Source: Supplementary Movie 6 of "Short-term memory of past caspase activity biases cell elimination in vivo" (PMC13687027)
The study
The authors ask what decides whether a cell with active caspases dies or survives, using live imaging and optogenetics in the notum (dorsal thorax epithelium, a single cell layer) of Drosophila pupae. Dying cells are extruded from the layer.

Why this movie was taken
All pupae express optoDronc::GFP, a light-activated initiator caspase, in the pnr-Gal4 domain, which covers most of the notum. A short, mild blue light pulse was given to the whole tissue and cell deaths were then tracked. Three panels: left, early pupa (about 18 h after pupal formation, APF); middle, late pupa (about 24 h APF); right, late pupa (about 24 h APF) in which the pro-apoptotic gene hid is depleted by RNAi in the same domain, to reduce the tissue's own caspase activity. Grey is E-cad::mKate, marking cell outlines; red dots mark dying cells. Images are local z-projections. Anterior is left, posterior right. The printed clock runs from 2 to 90 min, about 2 min per frame. Scale bars 50 µm.

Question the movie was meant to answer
Where and when do cells die after the light pulse, and does this differ between the three conditions?

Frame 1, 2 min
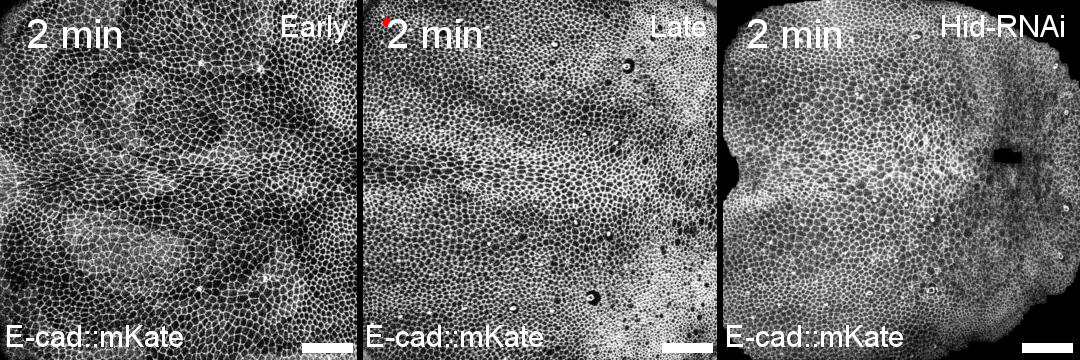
The pupal notum is a single-layered epithelium whose cells are held together by belts of E-cadherin, and it normally removes some cells by caspase-driven extrusion while neighbours close the gap. In fly cells, Hid blocks the inhibitor Diap1, freeing the initiator caspase Dronc to activate the effector caspases Drice and Dcp-1. Here blue light probably clusters optoDronc so that it activates itself, giving pnr-domain cells a similar brief caspase push. The experiment asks whether that push kills every cell or only those made vulnerable by developmental stage, position or their own Hid-dependent caspase activity, which the hid RNAi should lower.

At 2 min all three epithelia are intact, with continuous junctions and no widespread constriction. The early tissue has comparatively large cells, with a band of narrow, anteroposteriorly elongated cells along the midline; the late tissue is more finely packed, especially posteriorly, probably reflecting intervening divisions. Scattered small, bright-rimmed profiles in the older tissues are probably sensory organ cells. Only one cell is marked as dying, at the anterior lateral edge of the late notum. So soon after the pulse, it may be a developmental death already under way; the light response has yet to become visible.

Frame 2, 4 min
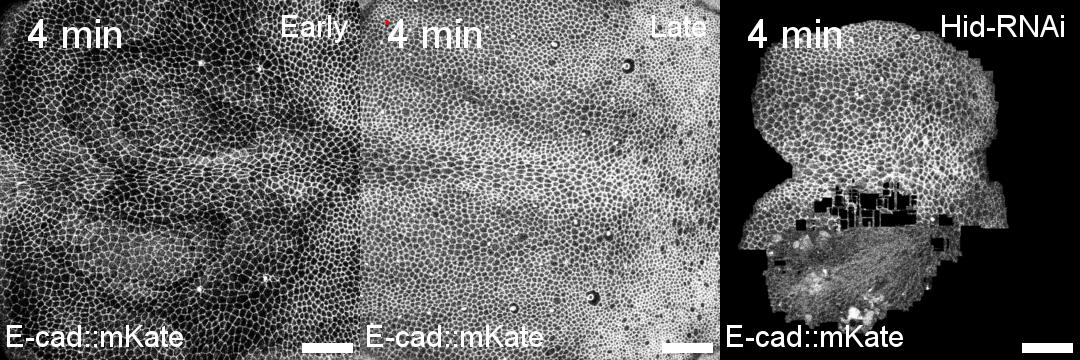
The early and late epithelia have not yet visibly responded as tissues to the caspase push: their cells keep the same packing and continuous E-cadherin junctions, and no new deaths are marked. That fits the biology, because Dronc must still cleave Drice and Dcp-1, and these must then act on enough substrates, including the apical microtubules whose loss lets a notum cell constrict (PMC9233712), before the cell leaves the layer. In a companion movie with a strong pulse, a caspase sensor rises across the tissue only at about 14 min. The single marked cell at the anterior lateral edge of the late notum is still marked, but its mark is fading, as expected for a death dated at or before the start of the clock. It was therefore probably already under way rather than a fast light response.

The hid-depleted epithelium has not been torn or lost half its cells. Its pupa probably moved or shifted in depth, so the projection missed the layer and picked up fibrous material from another depth. Where cells remain visible, their junctions are intact, but deaths elsewhere cannot be judged at this moment.

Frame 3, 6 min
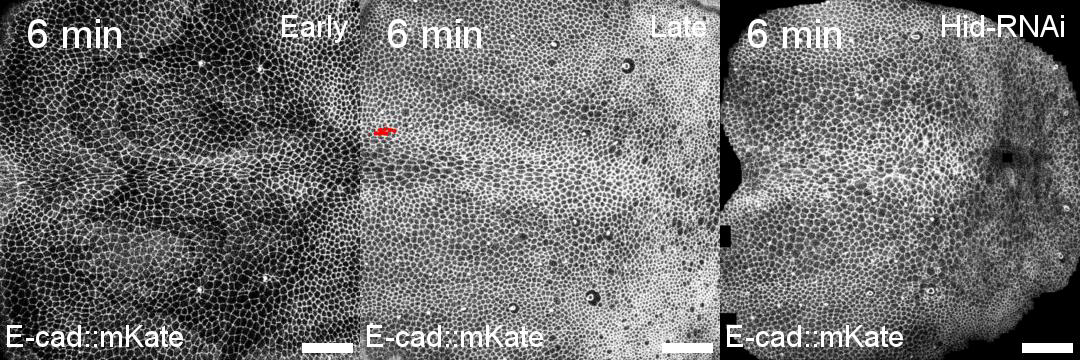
The late notum now marks deaths at a second site, while the early and hid-depleted tissues still mark none. The new site is anterior, just lateral to the elongated midline cells, and consists of about four small adjoining marks in a line, so a short row of neighbouring cells is being lost together rather than one narrow cell. In other studies of this tissue, cells of the midline and posterior region die often during normal development (PMC9233712). In a companion movie without any light-activated caspase, effector caspase activity is also high in the anterior paramedial tissue, so these cells may already have carried enough activity to be close to commitment. Six minutes is early for a response to the pulse, so deaths already under way, or cells needing only a small extra push, are likelier than a purely light-induced start. The first marked cell, at the anterior lateral edge, is no longer marked and has left no gap, consistent with completed extrusion.

The hid-depleted epithelium is again seen as a nearly continuous sheet, which confirms that its apparent loss at 4 min was an imaging failure. Its absence of marked deaths cannot yet be credited to losing Hid, since the early tissue has none either.

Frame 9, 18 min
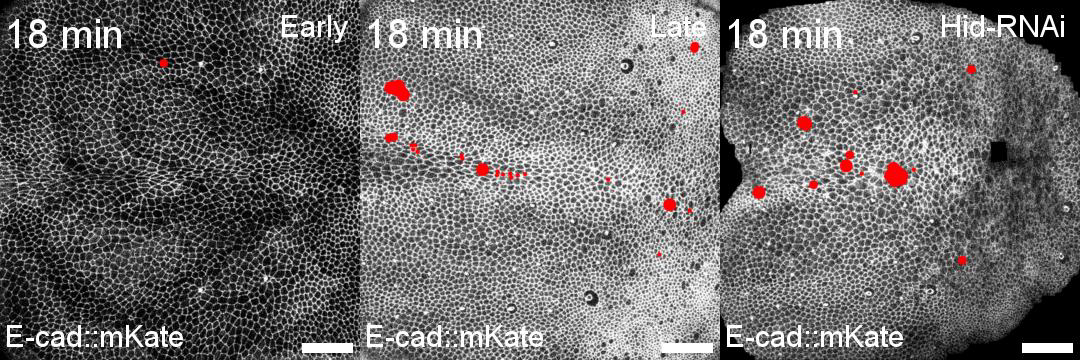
Cells now begin dying in numbers, but commitment differs with age and position. The late notum first adds deaths around the anterior paramedial site, then about five adjacent midline cells go together, marked from 10 min and centred on 14. By 18 min scattered deaths reach the posterior. The early notum loses only one cell, laterally, so most of its cells so far tolerate the pulse, perhaps from lower prior caspase activity or weaker optoDronc expression. The adjacent deaths may reflect shared vulnerability; in other studies, dying notum cells protect neighbours through ERK pulses, but near-simultaneous activation could outrun this.

The hid-depleted notum starts dying at about 10 min and has about fifteen marked cells by 18, many near the midline, although hid RNAi alone almost abolishes developmental death in the notum (PMC12992536). OptoDronc may drive them downstream of Hid, or knockdown may be partial. All three sheets remain closed.

Part of this first wave may not be a response to light at all. Several marked cells in both older tissues already had condensed E-cadherin at their apices at 2 min, so they were probably leaving, or strongly primed, when the clock began. The late paramedial and midline rows showed no such focus beforehand and went faster.

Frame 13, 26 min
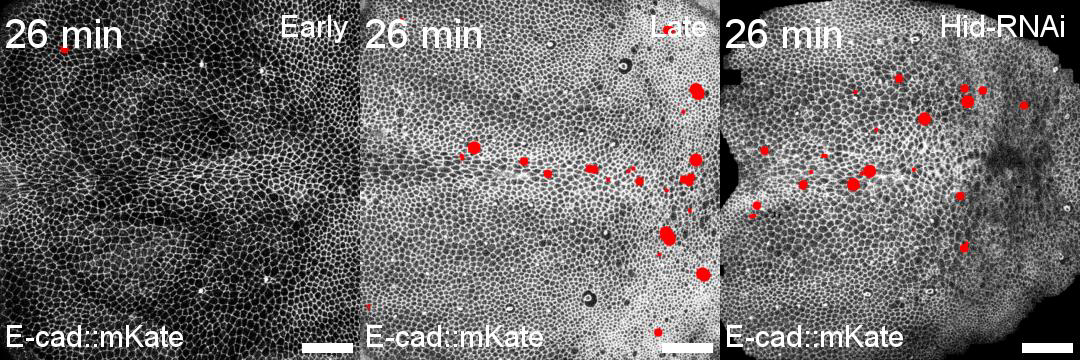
Caspase-driven death is now gathering pace in both older tissues, and in the late notum its centre has moved posteriorly. The late notum's anterior paramedial cluster ends by about 24 min. Its midline row is unmarked by 20 min and leaves no hole, only a hazy strip of bright, crowded E-cadherin where neighbours have presumably pulled together. New deaths follow along the midline and across the posterior tissue, while most lateral cells persist; those at the far edges may lack optoDronc, since pnr-Gal4 does not reach them. Within the domain the same pulse still kills selectively. In a companion movie the cells with effector caspase activity before any optogenetic push lie along the midline, in anterior paramedial tissue and later in a posterior band, much the same places, so prior activity probably sets who dies.

The early notum loses only one more cell, at an anterior lateral site marked from about 20 min, so its tolerance is not merely a few minutes' delay.

The hid-depleted notum still dies at a comparable pace, along the midline and increasingly in posterior lateral tissue on one side. Less Hid has not made it behave like the early notum so far; direct Dronc activation, other death genes such as reaper, or residual Hid could explain this.

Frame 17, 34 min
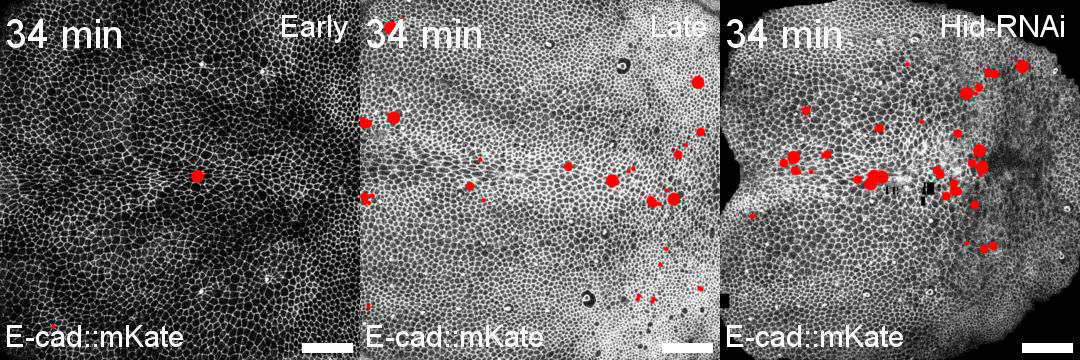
The hid-depleted notum now accelerates, while the late notum holds a roughly steady pace and the early one remains largely tolerant. Knockdown tissue goes from about 22 marked cells to nearly 40, concentrated along the midline and in a posterior transverse band. Several neighbouring cells die almost together, so any local protection by dying cells isn't preventing clusters. Reduced Hid therefore neither blocks death nor erases the midline bias so far. Direct Dronc activation may bypass Hid, or lower earlier caspase activity may have left more vulnerable cells alive at the pulse, but pupae and fields differ. These cells' E-cadherin began to condense before they were marked, mostly from about 8 to 14 min, so this wave, unlike the first, starts constricting at a time that fits the pulse.

In the late notum, earlier midline and posterior deaths clear without gaps while others start there. From 26 to 30 min, deaths also reappear anteriorly, beside the midline and laterally, so my posterior shift was not a one-way sweep.

The early notum's anterior lateral death ends, and a single elongated midline cell, its junctions already pinched to a bright focus by 26 to 28 min, is marked from 30, with another faint lateral mark at 34. Its neighbours stay intact, consistent with a high death threshold.

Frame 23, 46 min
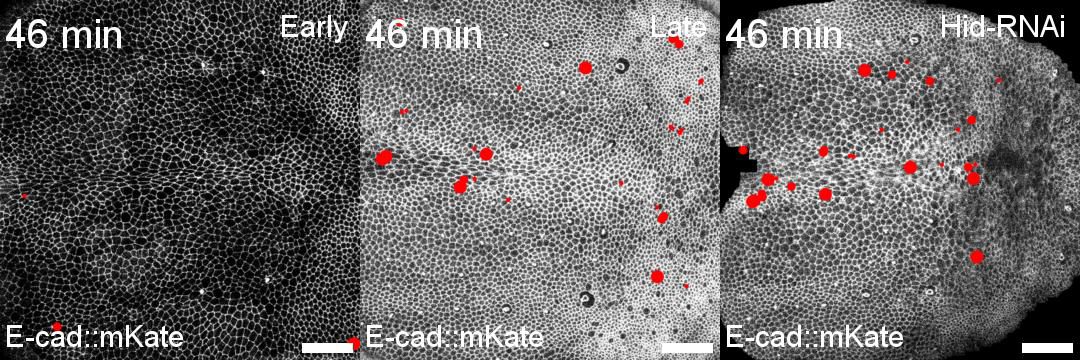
The caspase response crests rather than spreading to every cell. The late notum goes through its largest burst, centred on its posterior region and mostly on one side of the midline, where a chain of nearby cells is marked together at 38 to 40 min and has largely cleared by 46. Neighbours have resealed the layer, while new deaths start along the anterior midline and at scattered lateral sites. One brief pulse thus gives widely varying delays, probably because cells differ in starting caspase activity, inhibitors or optoDronc level.

The hid-depleted notum's acceleration was transient: marked cells fall from nearly 40 to just over 20 as its posterior band thins, while deaths continue along the anterior midline and on one lateral side. Such left-right bias may reflect illumination or mounting as much as biology.

The early notum's elongated midline cell is gone by 40 min, its neighbours rejoined without a gap. One cell then dies at the anterior midline and one at the posterior lateral edge, while at an anterior lateral site two cells a few micrometres apart die about 6 min apart. Even in this tolerant tissue, a death does not reliably spare the cell beside it for the next few minutes, though early cells rarely commit at all.

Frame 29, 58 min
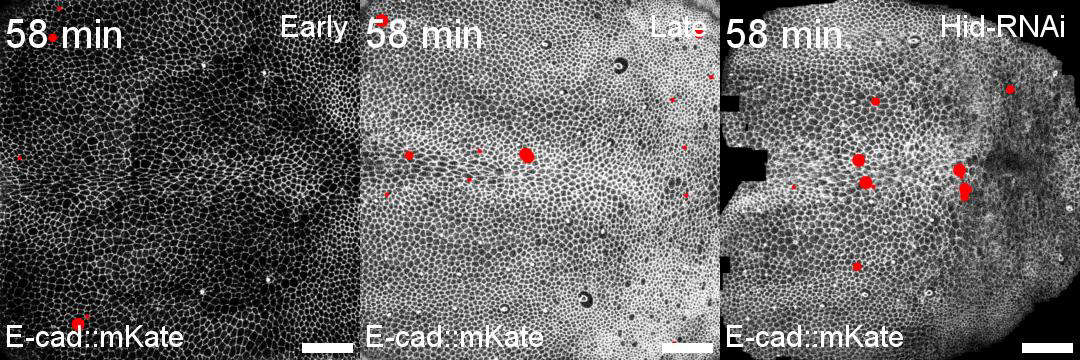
The caspase response is now waning in both older tissues, although most cells survive. The late notum falls from about 20 marked deaths to about ten. Posterior cells keep dying singly or in pairs until about 54 min, and the sheet behind them stays closed. Midline cells continue to commit, including one farther posterior that is marked from 54 min. The most vulnerable cells have probably been used up while survivors restrain or clear their active caspases; optoDronc clusters probably also come apart after the light.

The hid-depleted notum drops faster, from just over 20 marked cells to fewer than ten by 52 min. A smaller group then dies along the midline, with adjacent cells marked together at its posterior end. This decline fits a spent response, but part of the anterior midline is missing from the projection, so some deaths there could be missed.

The early notum loses an anterior paramedial cell, marked from 48 to 56 min, then gains a few anterior deaths, laterally on both sides and at the midline. That slight rise may be a delayed response, but developmental death alone could account for it: a companion notum of about 20 h, kept without blue activation, carries roughly four to eight marks at most times.

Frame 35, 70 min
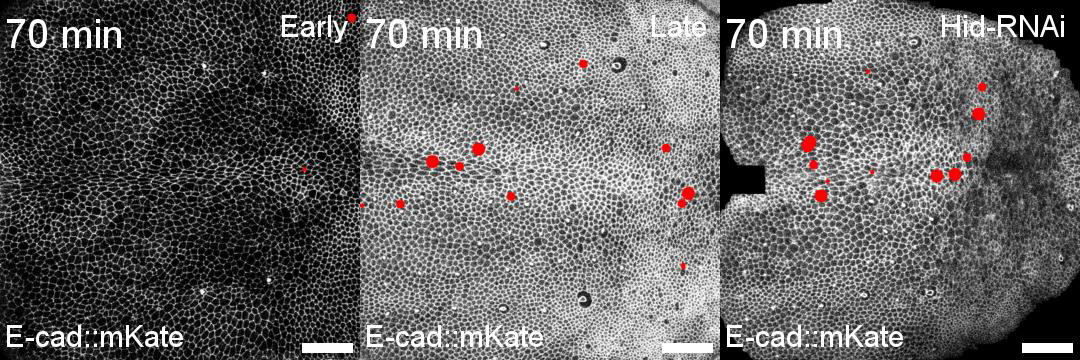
The caspase response has settled into a low, persistent phase rather than ending. The late notum holds at roughly a dozen marked deaths, with midline and paramedial anterior cells and a few far-posterior cells replacing those that finish. The delay lies in commitment, not in slow extrusion: cells lost now looked ordinary for the first half hour, and their E-cadherin began to condense only about 20 min before they were marked, the same lead as in earlier deaths. They may have reached the threshold slowly, or be normal developmental deaths, already common at the midline and posterior in other studies (PMC9233712) and running at about half this number of marks in an unactivated companion notum.

The hid-depleted notum also levels off and rises slightly, to about a dozen. Its adjacent posterior midline group clears by about 66 min, then nearby cells are marked, with others farther lateral on one side. Anteriorly, two close neighbours peak at 66 min while another group starts across the midline. Developmental death is a poorer explanation here, because hid RNAi almost abolishes it (PMC12992536). Shared vulnerability could explain the clustering without death spreading between cells.

The early notum's anterior deaths end by about 68 min, leaving a posterior midline death that peaks at 66 and a new one at the posterior lateral edge. Its slight rise was therefore brief. All visible tissue stays sealed.

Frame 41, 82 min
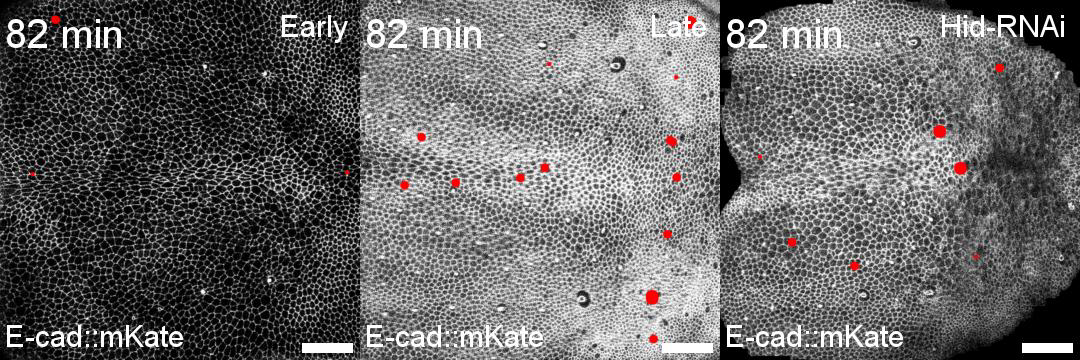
Both older tissues keep losing cells at a low and, so far, similar rate: about a dozen deaths in each reach their midpoint between 72 and 82 min. In the late notum, most anterior midline deaths end by 76 min. A paramedial cell and a midline cell are marked from 76, and three more midline cells follow at 80, spaced tens of micrometres apart rather than touching. Posterior cells also continue to die, keeping the total marked at about a dozen. This spacing fits independent threshold crossing, perhaps helped by neighbours' ERK protection, although developmental death could contribute.

The hid-depleted notum clears its anterior cluster and posterior midline group by about 76 min. Isolated lateral cells then die, followed by two posterior paramedial cells, leaving about seven marks at 82, against a dozen in the late notum. Lower Hid might limit late commitment by removing the developmental deaths that probably still run in the late notum, but the gap is a handful of cells, within chance for such counts, and anterior coverage is incomplete.

The early notum loses single cells at the posterior and anterior lateral margins and posterior midline, with a faint new anterior midline mark at 82. Its tolerance persists, and survivors everywhere keep the visible sheet sealed.

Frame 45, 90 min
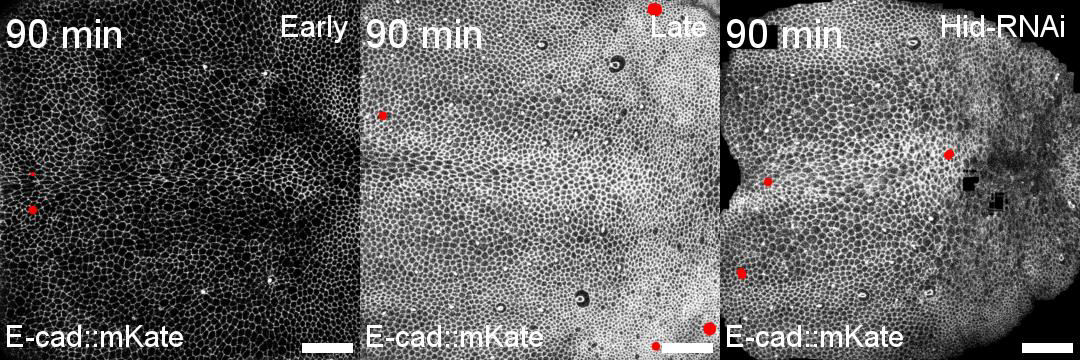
The late notum's slow phase of death continues to the end as far as the marks can show. Its three anterior midline deaths, centred together on 84 min, finish by 90 and most of the posterior row clears, leaving about four marks, one of them a new anterior paramedial cell. The hid-depleted notum falls to three. This drop does not show that dying has stopped: each mark lasts about 10 min and is centred on its death, none begins in the last frames, and so cells dying after the movie's end are unmarked. The few deaths from 86 min are too few to tell a lull from chance.

The early notum loses two anterior cells about 35 µm apart, at and beside the midline, peaking about 2 min apart, so it remains tolerant but not immune. Survivors keep the layer sealed; the square posterior holes in the hid-depleted notum are projection failures.

Over 90 min the pulse was followed by selective killing: about 130 deaths in each older tissue and about 19 in the early one, a few percent of cells against well under one percent. Hid knockdown gave no obvious protection here, perhaps because optoDronc bypasses Hid, though one pupa per condition cannot settle this.

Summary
Light probably clusters optoDronc, which activates effector caspases directly. A cell that crosses its threshold constricts and is extruded while E-cadherin-linked neighbours close the gap. At 2 min all three sheets were intact, with one death marked, in the late notum, probably already under way.

From 6 to 14 min the late notum lost anterior paramedial and then midline cells, then posterior cells. It had its largest burst, mainly posterior, at 38 to 42 min, and after a dip near 54 to 58 min a slow phase of about a dozen marks. The hid-depleted notum began dying at about 10 min and peaked near 40 marked cells at 30 to 34 min, mostly along the midline and a posterior transverse band, before a similar slow phase. The early notum lost only scattered cells throughout. The final fall in marks is partly because deaths after the movie's end are unmarked. In every condition most cells survived and the visible epithelium stayed closed. Individual caspase thresholds or doses therefore probably decide which cells commit, and when.

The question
The movie answers partly. Age makes the clearest difference: about 135 deaths in 90 min in the late notum against about 19 in the early one, roughly 3% against 0.6% of cells. The early deaths need not be light-induced, since a companion notum of about 20 h without blue activation lost about 39 cells in the same time. Late deaths favour the midline, anterior paramedial and posterior tissue, mostly between 10 and 50 min. Hid depletion changes neither the onset nor the midline bias obviously and gives about 131 deaths among fewer, larger cells, with a sharper peak. Lower endogenous caspase activity is thus not shown to reduce killing here. One pupa per condition, differing fields, projection gaps and unmeasured optoDronc levels prevent firm conclusions.

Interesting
First, about five neighbouring late midline cells are marked together, centred on 14 min, and leave a hazy strip of crowded junctions rather than a hole. In both older tissues neighbours die within minutes of each other about twice as often as chance timing predicts, so ERK pulses from dying cells do not visibly prevent clusters. Shared caspase activity is a guess. Imaging caspase and ERK reporters together, with and without EGFR inhibition, would test it.

Second, one pulse is followed by deaths for more than an hour, yet marked cells typically start condensing E-cadherin only about 20 min before their mark. The delay is therefore in deciding to die, not in slow extrusion; confidence is fairly high. Conversely, some of the cells lost by about 22 min were already constricting at 2 min, so part of the first wave probably began without the pulse. Late deaths may be developmental. Caspase sensor traces per cell, compared with unilluminated siblings, would separate them.

Third, deaths map onto tissue that carries caspase activity without optoDronc: in a companion movie a sensor lights up the midline, anterior paramedial cells and a posterior band. The hid-depleted notum still dies in the midline and band, although hid RNAi almost abolishes developmental death (PMC12992536) and, in another companion movie, leaves only sparse sensor signal there. Residual activity, a Hid-independent vulnerability, or uneven optoDronc or light could explain this. Confidence is low. Replicates registered to landmarks, with optoDronc::GFP measured per cell, would tell.

